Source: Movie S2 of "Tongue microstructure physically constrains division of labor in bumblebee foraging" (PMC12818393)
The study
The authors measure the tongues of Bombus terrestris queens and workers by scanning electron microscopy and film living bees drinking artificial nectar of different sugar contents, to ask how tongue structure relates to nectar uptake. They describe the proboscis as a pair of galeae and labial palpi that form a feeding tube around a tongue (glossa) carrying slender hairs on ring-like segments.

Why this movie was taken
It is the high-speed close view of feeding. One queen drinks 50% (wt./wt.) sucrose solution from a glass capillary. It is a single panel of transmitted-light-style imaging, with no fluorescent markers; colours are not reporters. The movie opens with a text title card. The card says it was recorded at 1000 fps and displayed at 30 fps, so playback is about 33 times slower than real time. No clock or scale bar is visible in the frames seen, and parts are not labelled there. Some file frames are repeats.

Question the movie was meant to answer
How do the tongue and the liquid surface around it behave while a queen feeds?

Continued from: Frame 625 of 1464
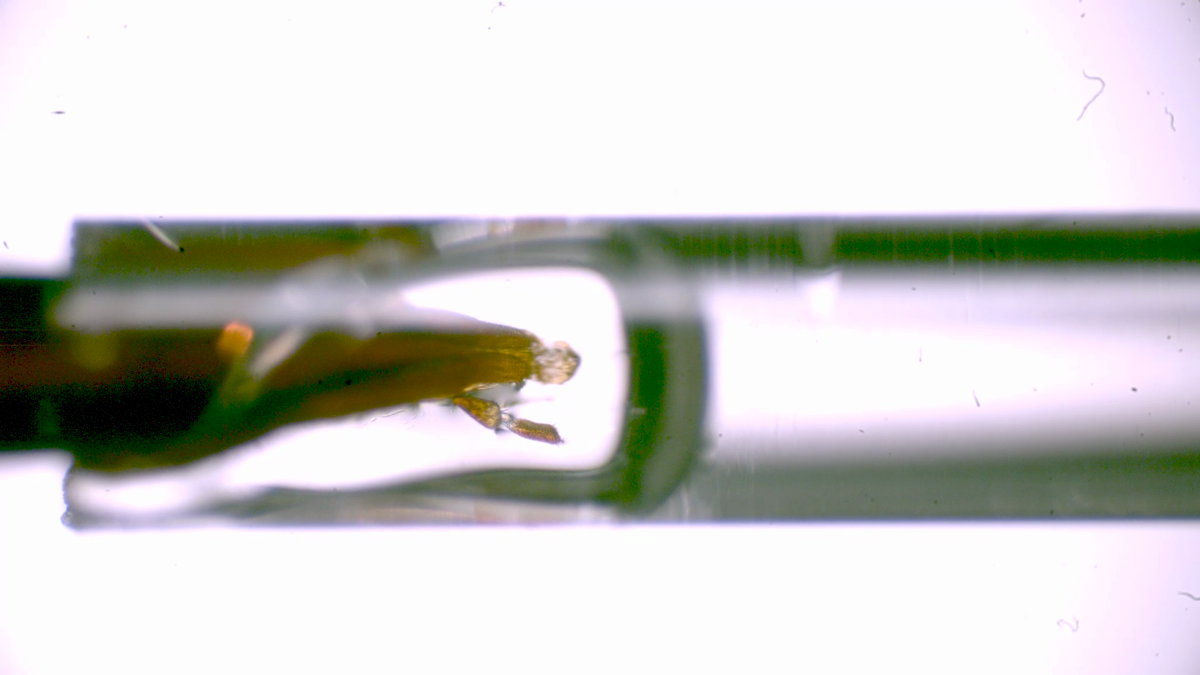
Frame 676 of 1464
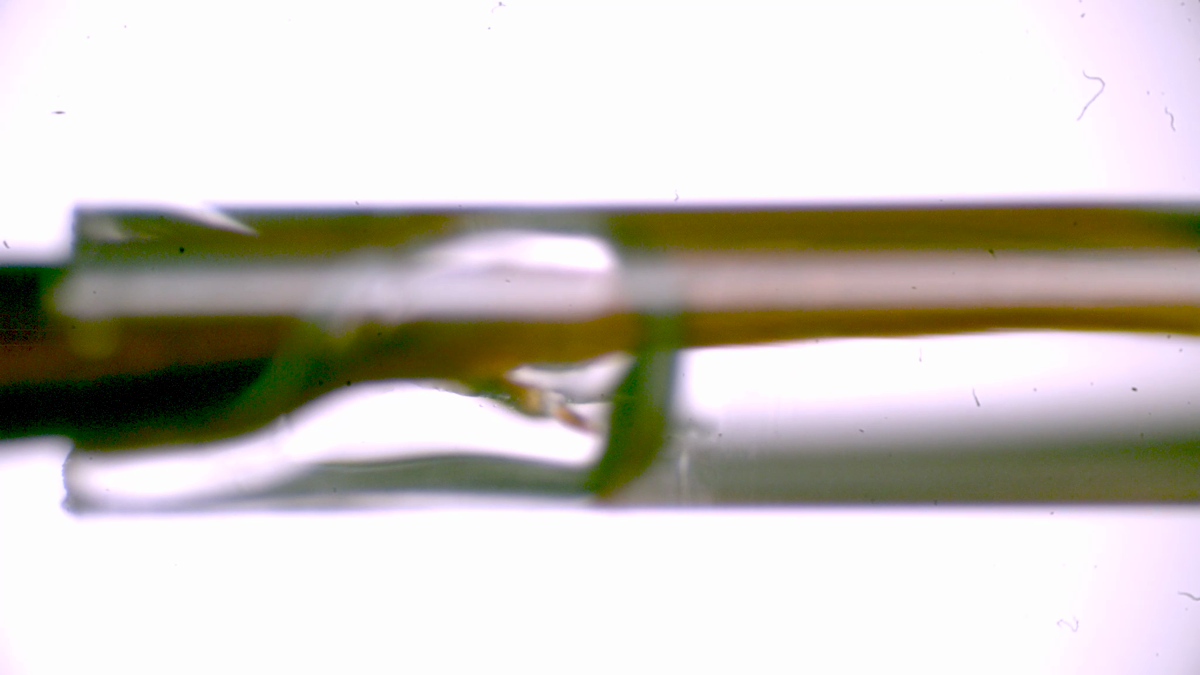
The queen hesitates with her glossal tip outside the tube, then drives it across the air gap into the syrup. For up to 26 ms the lobe stays exposed, short clumped hairs jutting near its base, while galeae and palps edge forward with it. So the first approach to the liquid comes largely from a small push of the whole mouthparts, and extension from the tube follows. The tongue then reaches the meniscus within 8 ms, pierces it in the next 8, and leaves view within 9 more, travelling well over one capillary diameter in that last step.

As the tip enters, it drags the liquid front deeper around it, probably because wetting lags behind the fast tongue. Only afterwards does the front shift headward, which strongly supports displacement by the immersed tongue.

The shaft looks broad but smooth-edged beside one wall, with no herringbone yet, so its hairs are probably still mostly flat; refraction by the glass may exaggerate its width.

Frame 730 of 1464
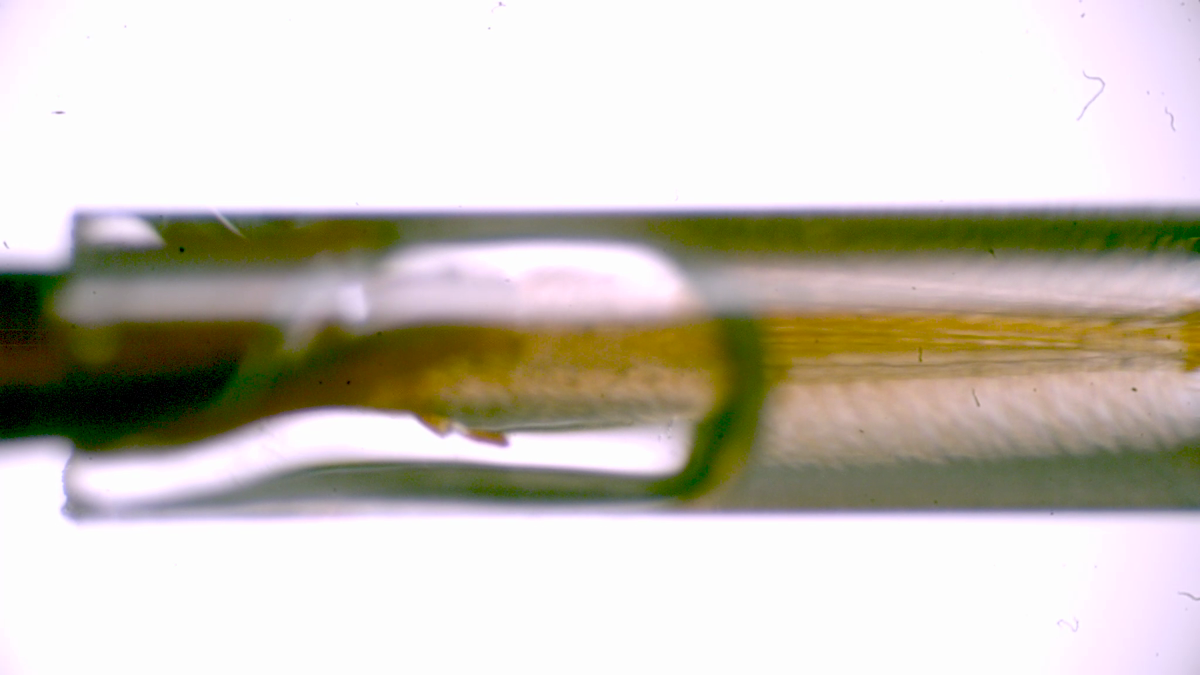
The queen opens the brush from an air-bridged start and draws it slowly back, and the syrup-filled tongue becomes a liquid link between meniscus and feeding tube. In the syrup, hairs show a herringbone within 9 ms at most, change little for roughly the next 20, then fan almost to the glass as the core shows lengthwise lines. Retraction is already under way: from about frame 688 the shaft's texture slides headward, and by the end the collar behind the terminal lobe is coming into view.

In the air gap, the exposed shaft gains a thick, stippled coat with a smooth edge. It is narrower than the submerged brush, so surface tension probably confines the hairs around syrup, some carried out by the retreating shaft and some perhaps wicked headward between hairs.

The palp tips draw headward while the meniscus moves steadily deeper, by about 0.3 capillary diameter. It keeps moving after the palps have nearly stopped, so their withdrawal cannot be the whole cause. The moving shaft is a sufficient main cause; wicking onto the tongue, or suction through this wet bridge, could contribute. I earlier treated an air gap as evidence against suction; this continuous coat weakens that argument.

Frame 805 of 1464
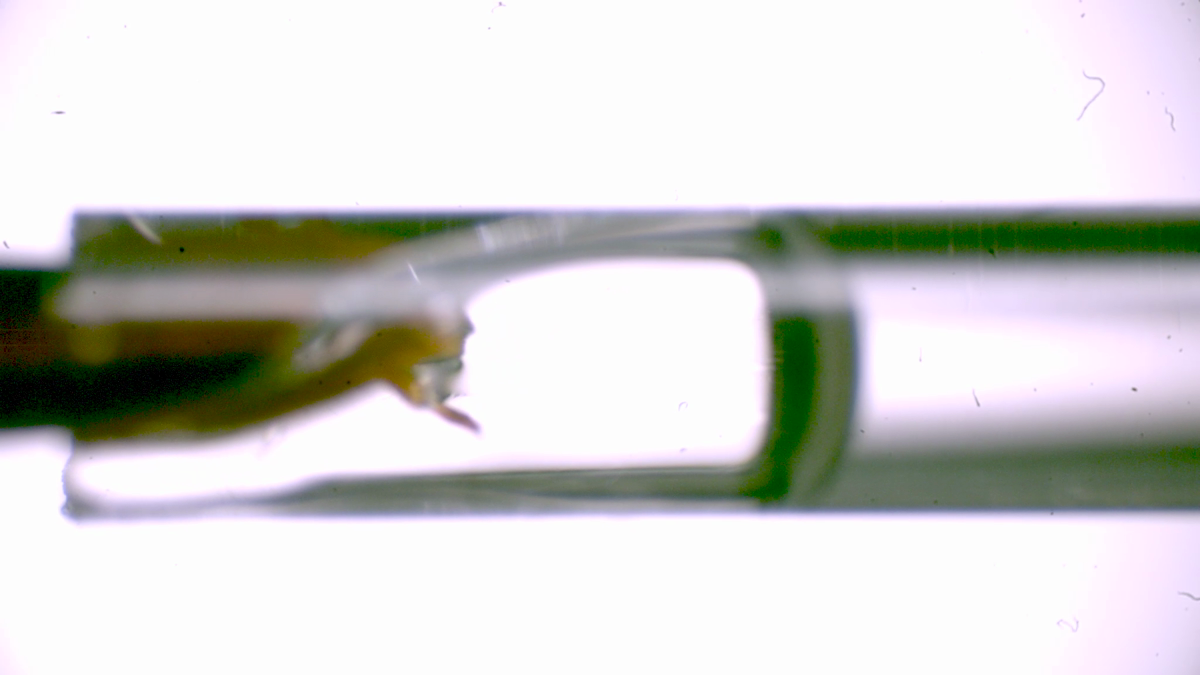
The queen withdraws her spread brush from the syrup, carrying the load across the air as a detached column. The terminal lobe is back in view within 13 ms while hairs still reach almost to the glass, so the slow retraction of the loading phase runs on into the fast one before the brush folds. The tip covers about half a capillary diameter in the next 12 ms, then roughly a full diameter in another 12 as it leaves the meniscus. It emerges slender, with a pale coat wedged along one side, probably syrup held among collapsed hairs. It is inside the tube within 13 ms more.

The meniscus retreats until the tongue breaks free, slips headward by about a tenth of a diameter, then nearly stops. This fits retraction driving its earlier creep, and relaxation the slip. Suction through the wet bridge probably ends at the break, apart from any flow along a film on the glass.

Small beads remain at the tube opening while unloading probably proceeds inside. The mouthparts then draw back slightly, leaving a gap of about one diameter; uptake and withdrawal both probably contribute.

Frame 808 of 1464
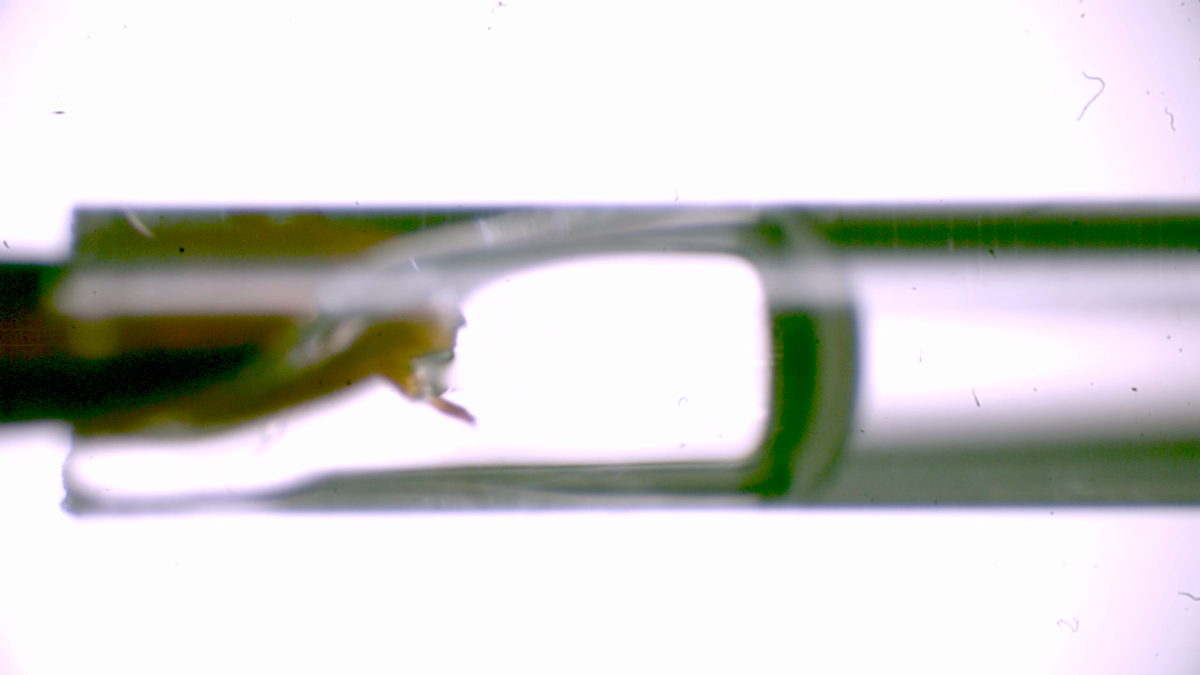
The queen keeps her glossa hidden in the feeding tube, with no new lap started over these 3 ms at most. Unloading is probably continuing inside. The meniscus holds its place along the capillary, so the headward slip after the tongue broke free has settled and no uptake is detectable over so short a time. The palp tip draws headward by only a trace, too little to separate from jitter. The mouthparts and glass shift sideways together, which is not a feeding stroke.

Syrup also appears to remain as a film along the glass, with a pale band curving from the meniscus toward the tube tip, unless that band is refraction at the wall. A thin film of viscous syrup would probably carry little flow, and the still meniscus gives no sign of any.

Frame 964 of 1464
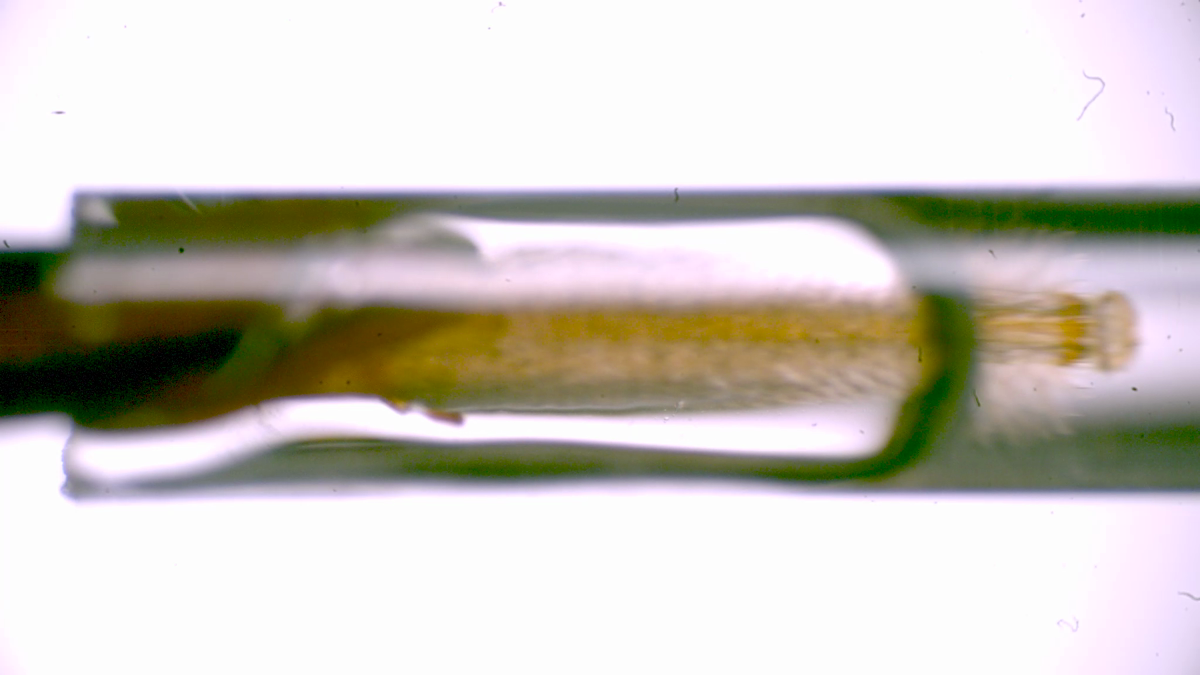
The queen runs most of another lap, with a growing share of her glossa crossing air. She first keeps it in the tube for up to about 54 ms more, about 87 ms at most since the last retraction and her longest pause so far, perhaps because clearing a load of thick syrup takes time. During the pause the meniscus creeps deeper by about a twentieth of a capillary diameter, much as it did during the previous wait; slow drainage or suction along the wall film could explain it, while the mouthparts also edge forward.

Within the next 26 ms the smooth tongue crosses the gap and leaves view, pushing the meniscus headward. The hairs then bristle and fan nearly to the glass as the exposed shaft gains a thick, stippled coat. From about frame 895 the shaft slides headward throughout this loading, by half a diameter or more before the terminal lobe returns. Its exposed part leads the submerged part, so the visible tongue lengthens by about a tenth.

The meniscus retreats about half a diameter while the palps withdraw much less, so retraction of the loaded shaft is probably the main cause, with syrup moving onto the exposed hairs adding to it. Finally the terminal lobe returns with hairs behind it still spread.

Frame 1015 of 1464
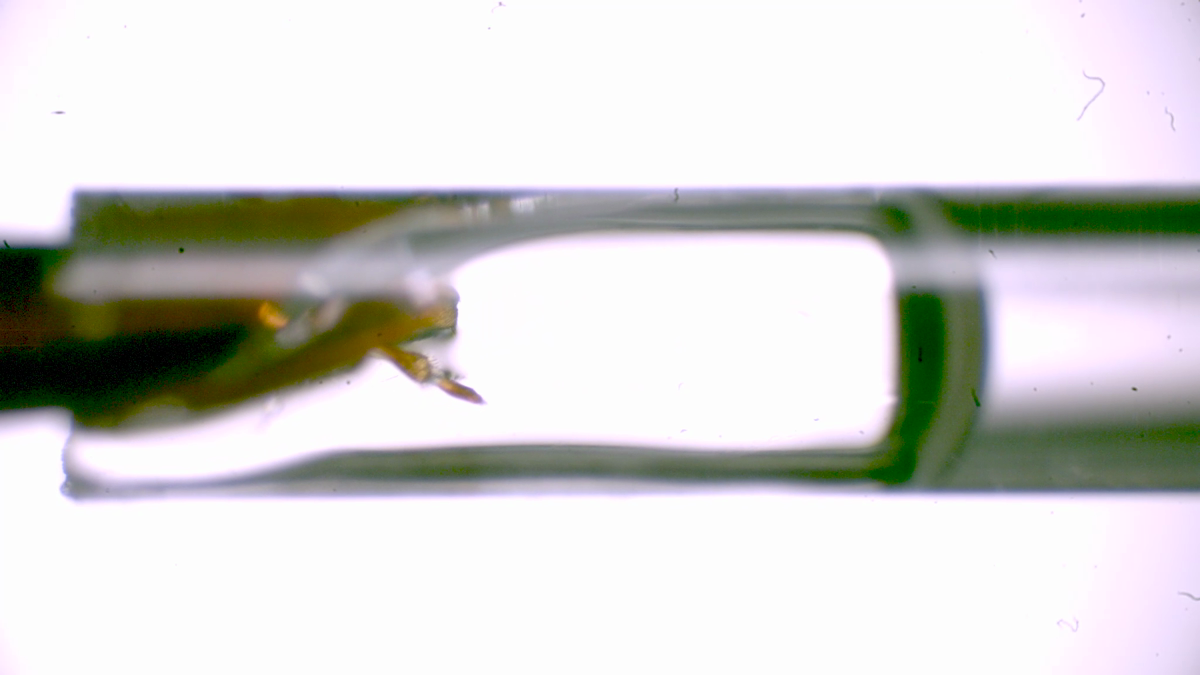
The queen completes the retraction, carrying her load across the longest air gap so far. The tongue accelerates throughout: its tip covers about a quarter of a capillary diameter in 9 ms, then roughly half in each of the next two 8 ms steps. The remaining full diameter takes 9 ms at most. It leaves the liquid still bristly, about a third of a diameter wide, unlike the slender exit of the last lap; within about 6 to 9 ms in air the hairs close into a pale coat, with the slender tip projecting beyond them. Folding of the hairs, surface tension around the load, or the nearing tube opening could each narrow it.

The meniscus moves deeper until the tongue breaks free, then eases slightly headward and flattens, again fitting retraction followed by relaxation. It settles about 1.5 diameters from the tube, up from about one last lap, consistent with net intake.

A pale wedge, probably syrup, remains between the tube opening and one wall, so some load may not enter the tube immediately. With the glossa hidden, the tube edge edges headward while a palp tip swings forward, showing that these parts can move separately.

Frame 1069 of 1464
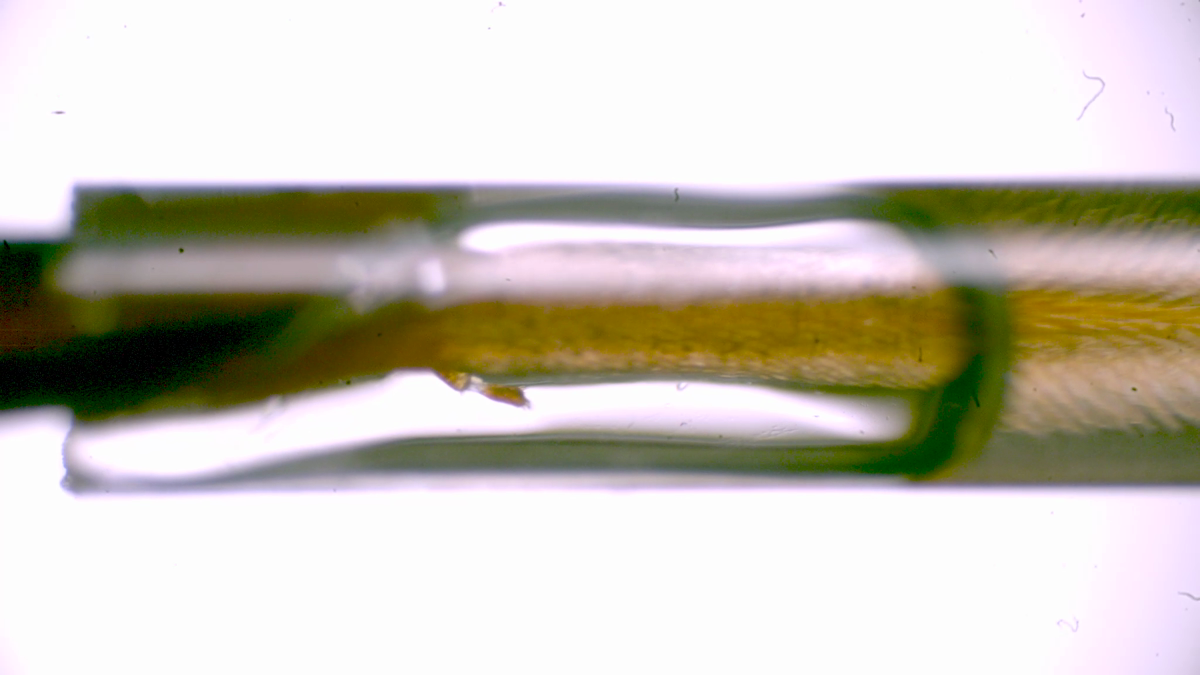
The queen starts another lap, raises her hairs along both exposed and submerged shaft, and begins drawing the loading tongue back. The smooth glossa covers about 0.7 capillary diameter in one 9 ms step, then more than 1.6 in the next, entering the liquid and leaving view. The meniscus shifts slightly headward only after entry, again fitting displacement.

Within another 9 ms at most, the submerged shaft shows a herringbone while the exposed shaft gains regular cross-bands, probably rows of hairs on the ring-like segments lifting together. Retraction has not begun, so this exposed part has not yet been dipped in this lap. Erection therefore seems to run along the tongue rather than needing full immersion, though a thin wet film could already cover it.

Over the next 18 ms, the exposed coat thickens while the shaft slides headward by about 0.28 diameter and the meniscus retreats by about 0.2. The visible palp tip stays nearly still, so mouthpart withdrawal cannot explain this. Retraction accounts for much of it, but at first the meniscus moves about as far as the shaft, although the tongue fills only part of the bore. Syrup wicking onto the raised hairs therefore probably contributes early; suction through the coat remains possible.

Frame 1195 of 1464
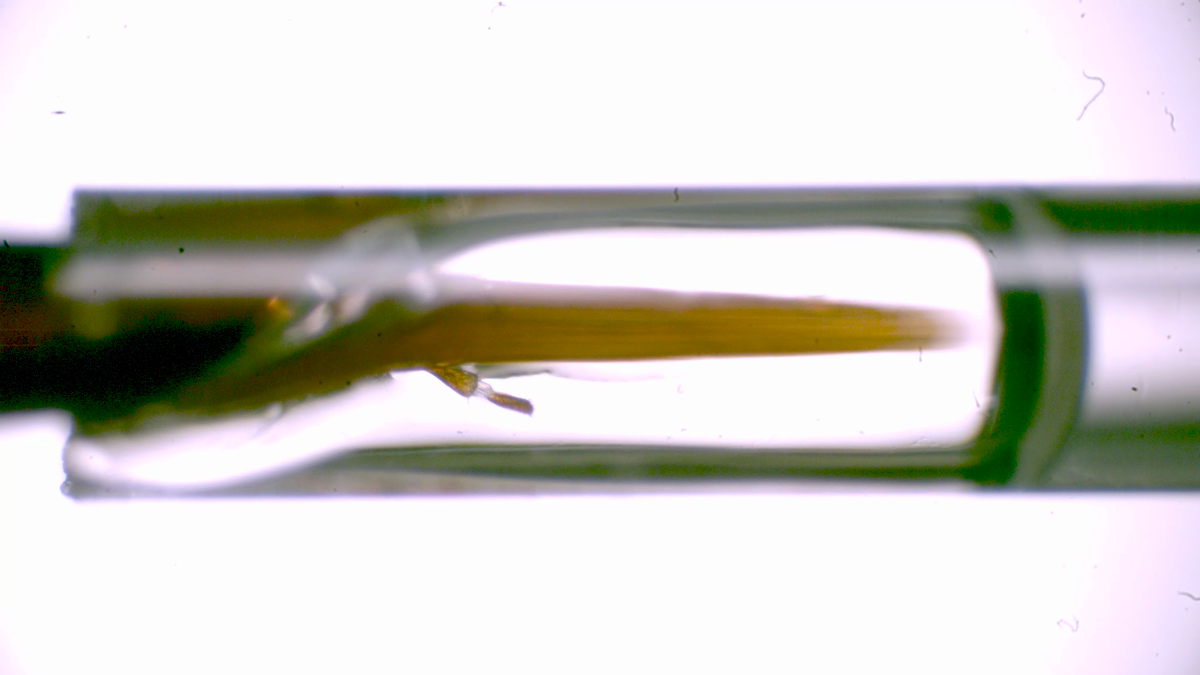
The queen finishes loading, pulls the glossa free with its brush still open, and unloads it before firing it out again. The exposed coat thickens as the shaft keeps sliding headward and the meniscus moves deeper, and the terminal lobe then reappears with hairs spread behind it. The shaft moves roughly three times as far as the meniscus over this stretch, so retraction is enough to explain the later retreat. Much of the coat now in air has been carried out of the syrup, which leaves wicking's share uncertain.

Fully in air, the loaded tongue is still bristly and about 0.4 capillary diameter wide, so leaving the liquid does not itself collapse the brush, as the last lap also showed. Syrup held between stiff, spread hairs probably keeps it broad. It then covers over 1.5 diameters to the tube within 21 ms and stays hidden for at least about 20 ms, repeats aside. It returns smooth and roughly half as wide, consistent with unloading and hair flattening inside.

The meniscus slips headward after release, then stays put as the new tongue nears it through air, again showing that displacement needs immersion. The gap reached about 1.75 diameters, up from 1.5; net intake and slight mouthpart withdrawal probably both contribute.

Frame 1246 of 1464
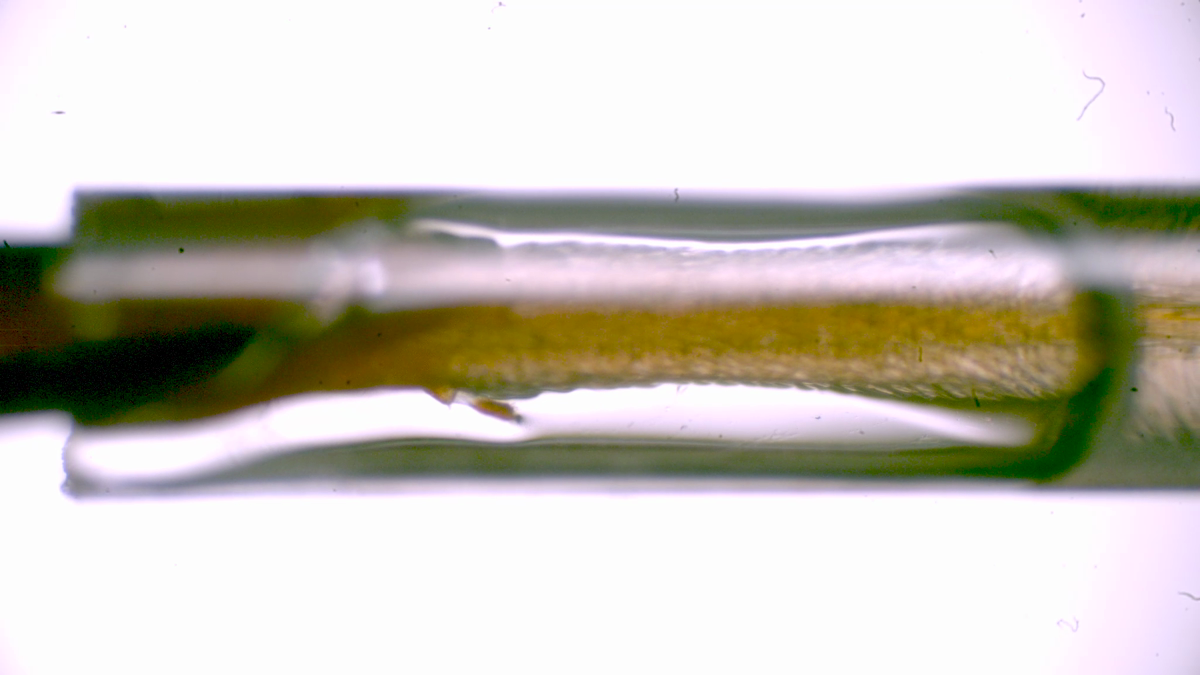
The queen fills her brush again while drawing it back, until only a narrow air sleeve separates the loaded shaft from the glass. Within 8 ms at most the tongue enters the liquid and leaves view, pushing the meniscus slightly headward. Oblique hair rows already show on both exposed and submerged shaft, and within 9 ms more the exposed part gains cross-bands.

Over the next 34 ms at most, its coat thickens and becomes stippled, while submerged hairs fan out and lengthwise lines appear in the core. The blunt meniscus becomes a wedge climbing between brush and wall, and wall syrup seems to bulge inward, though refraction may exaggerate this. Surface tension probably draws syrup into the spaces between hairs.

From about frame 1210 the shaft's texture slides headward, by about half a capillary diameter by the end, so slow withdrawal is under way although the terminal lobe is still out of view. The meniscus retreats about 0.3 diameter, while the palp tip draws headward only about 0.1. Meniscus and shaft move about equally far at first, which favours wicking onto the raised hairs as an early contribution. The shaft then outpaces the meniscus, and retraction alone could drive the rest.

